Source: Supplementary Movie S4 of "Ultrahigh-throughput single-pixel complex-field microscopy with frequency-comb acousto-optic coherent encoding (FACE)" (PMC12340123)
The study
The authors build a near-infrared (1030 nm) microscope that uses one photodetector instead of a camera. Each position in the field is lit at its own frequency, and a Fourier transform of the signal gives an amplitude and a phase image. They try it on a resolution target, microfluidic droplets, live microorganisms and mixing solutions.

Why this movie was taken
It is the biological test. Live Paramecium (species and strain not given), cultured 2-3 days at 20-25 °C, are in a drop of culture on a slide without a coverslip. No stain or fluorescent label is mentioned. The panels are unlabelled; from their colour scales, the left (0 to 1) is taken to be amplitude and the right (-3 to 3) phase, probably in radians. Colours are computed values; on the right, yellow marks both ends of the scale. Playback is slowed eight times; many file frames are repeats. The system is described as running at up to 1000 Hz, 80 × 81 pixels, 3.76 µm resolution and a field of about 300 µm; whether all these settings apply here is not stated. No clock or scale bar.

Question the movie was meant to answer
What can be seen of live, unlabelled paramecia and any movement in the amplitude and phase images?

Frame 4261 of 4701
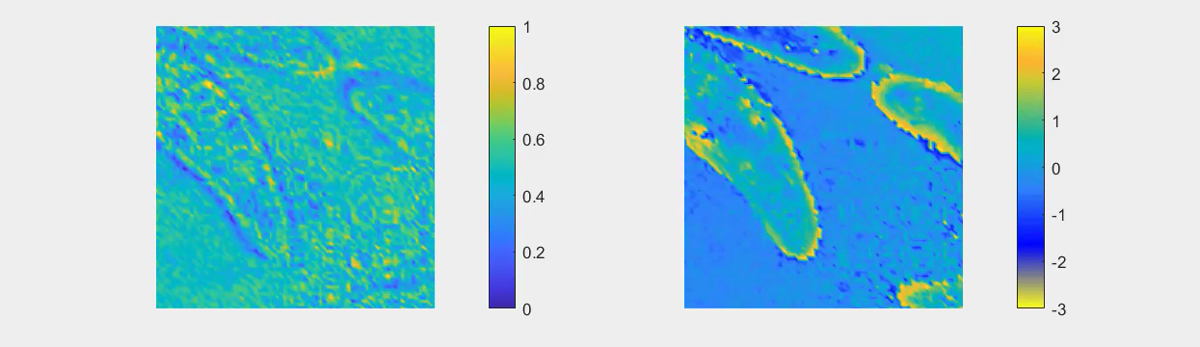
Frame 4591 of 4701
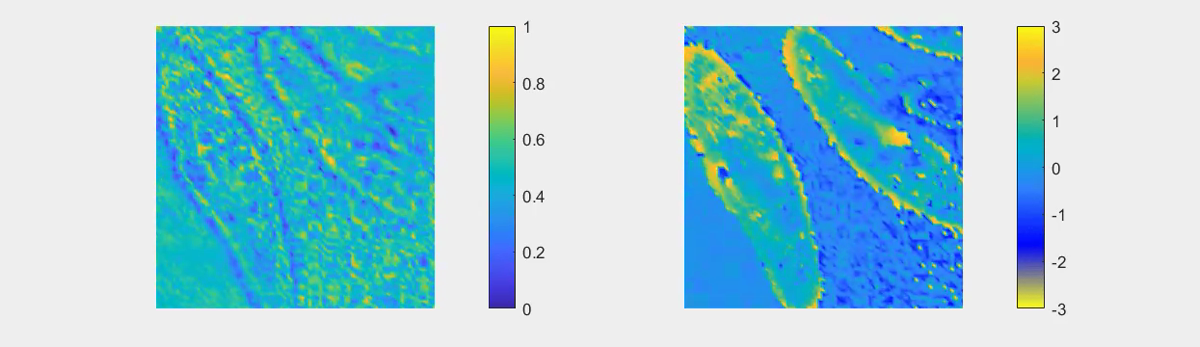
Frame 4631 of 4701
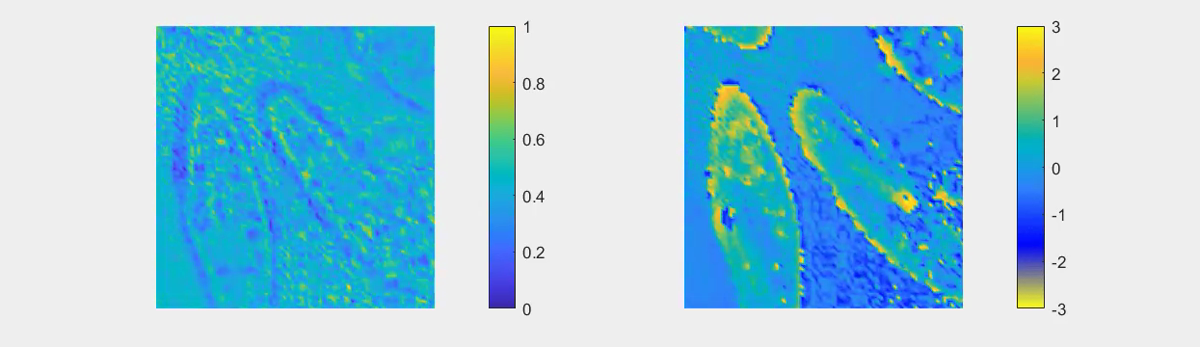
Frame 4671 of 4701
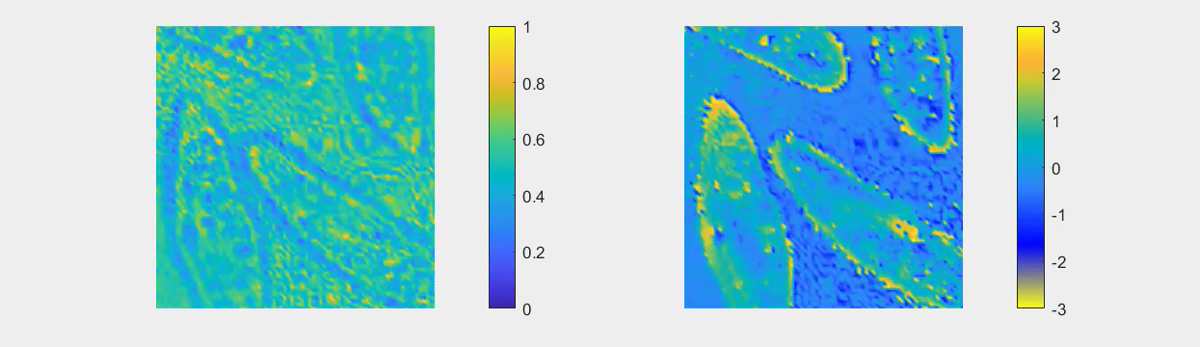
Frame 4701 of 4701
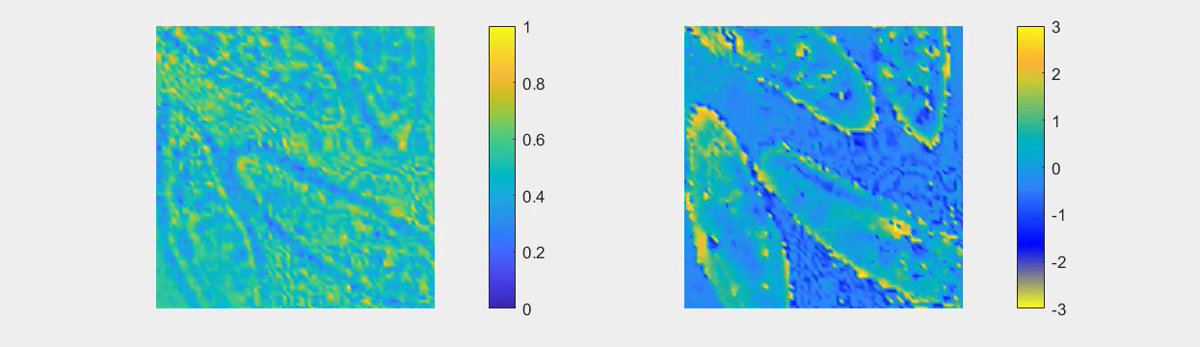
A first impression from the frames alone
The second 'surge' of the stalled cell may be a shared displacement, not renewed swimming. Seen: from about 4566 to 4631 the stalled cell and the oblique cell both shift in the same direction. They slow together by 4671 and barely move by 4701, and the cells entering above move broadly the same way. The stalled cell moves along its axis, but the oblique cell moves partly across its own axis, which ciliary propulsion explains poorly. Inference: a fluid pulse, a stage shift or a push may add to the stalled cell's motion. If so, only the first surge (about 4073-4113), when companions hardly moved, clearly supports intermittent ciliary drive. Differing distances and rotations argue against pure drift.

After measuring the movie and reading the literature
Stalled paramecium's second surge: probably its own burst
In one film, a parked paramecium and its neighbour end up moving the same way, but the parked cell's burst closely copies the one earlier burst it made while its one tracked neighbour stayed still, so most of the surge is probably the cell's own, with an uncertain amount of shared drift added.

What could not be tested comes first: there are no tracer beads, no visible cilia, no second cell movie, and the source's only figure of this experiment, S12, could not be displayed. The case is one cell (A) with two bursts.

The reader suggested that A's second surge is a displacement shared with its oblique neighbour (B). The shared motion is real. From 4553 to 4641 A moves (+25,+101) px and B (-5,+104) px. B starts with a slip of 5-7 px per 8 frames across its axis and almost nothing along it, which forward swimming alone does not explain. At 4649-4697 both drift left and down nearly in step, and A now moves across its own axis. That tail is the best evidence for a push or water movement.

One common displacement does not fit. A peaks at 4593, B at 4625. They begin with opposite sideways directions, A turns about 22° while B keeps its heading, and B turns about 18° later. The upper cell goes right while A and B go left. A fixed speck stays within about 1 px to 4625 while the cells move tens of px, which argues against a stage shift if it lies on the slide.

The most useful comparison is A's first surge. The one neighbour tracked there, E, moved at most 0.5 px per step through A's peak and then went the opposite way. The two speed profiles nearly coincide: 18, 20, 14, 10, 7 and 19, 22, 16, 12, 10 px per step (r 0.977). The two comparison runs match less, E 0.84 and B 0.63.

Several results limit this. Both cells start within about 8-16 frames of each other. Poor tracks of two further cells roughly agree with shared motion. The fit gives 93% to the first-surge profile and about 97% with B added, but shifting the alignment by 8 frames lowers these to 43-63% and moves B's weight from 0.07 to 0.70. The shared fraction inside the burst is therefore not measured. In a base-rate check 40 of 75 strong windows were also aligned, so alignment itself is common here.

Inference, about 0.65: A made its own lengthwise burst again, and shared drift lengthened it. B's sequence resembles an avoiding reaction. The reader's caution holds for the tail; the claim that only the first surge can support active drive is not supported.

The text read reports none of this. Hydrodynamic deflection, avoiding reactions and contact stalling are known; the nearest paper by title, on two swimming paramecia, was not opened.

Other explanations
1. Fluid pulse or drop flow carrying the cells, with A released from a hold (about 0.25). For: large shared downward displacement, nearly coincident starts, poorly tracked T and D roughly agreeing, B's pure sideways slip, common tail. Against: 32-frame difference in peaks, opposite sideways signs, separate rotations, C moving the other way in x, near copy of the first burst. A sheared flow could give different rotations, so this is not excluded, least of all in the tail. Needs tracers; not run.

2. Direct push of A by B (about 0.05 for the burst, more for the tail). Against: median gap 47-66 px at 4545-4577 and A then moves faster than B along A's own axis. For the tail: gap about 26-34 px and both go left.

3. Stage or field shift (about 0.03). Against: the speck stays while the cells move, and the cells move relative to each other over an 84 px path. The speck was not seen at that place in the droplet or ethanol-water medians, a weak test. If it lies in the optics it says nothing, and only the relative motion counts.

4. Registration or repeated-frame artefact (about 0.02). The still period reads about zero and inclusion tracks agree.

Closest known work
Nearest opened: PMC10206458 (passages), P. tetraurelia against pillars. Same: contact and hydrodynamic deflection are told apart; avoiding reactions are stop, backward swim, reorientation. Differs: fixed pillars instead of neighbouring cells; the passages read show no repeated burst from a stall. What is left as new is one unlabelled cell bursting twice alike, once beside a moving neighbour.

PMC8208649 (passages): review of contact stalling (thigmotaxis), escape acceleration, trichocyst jumps and avoiding reactions. Same kinds of behaviour; no paired displacement in the passages read.

PMC9946239 (passages): spontaneous avoiding reactions, backward swimming 156 ± 81 ms. Same sequence as suspected in B; single cells.

Ishikawa & Hota 2006, 'Interaction of two swimming Paramecia', is by title the nearest case; seen only as a reference in a check and not opened, so it may already cover the paired motion.

PMC6284593 and PMC10300678: search abstracts only; P. caudatum sliding on surfaces and modelled squirmers near walls.

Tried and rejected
- Frame-difference scan for splices and repeats: no obvious splice or zero-change step in the window at the 8-frame stride; exact repeats between kept frames could not be removed.
- Point tracking of edges and tips: edges slide along the body and tips stick at the border, so rigid registration replaced it; inclusion tracks agreed.
- Base rate for shared motion, left third against right third: it recovers this event (4569: cos 0.91, at least 82 px each side), but 40 of 75 strong windows (over 40 px) are also aligned, often because one long cell spans both sides. It does not show that the alignment is unusual.
- An earlier version of that script gave no output.
- Third-cell registration: too weak for timing.
- Subtracting the first-surge profile: residual correlates with B at only 0.59 and B's weight is unstable.
- No tracer particle was noticed in the frames viewed; no systematic search was made.

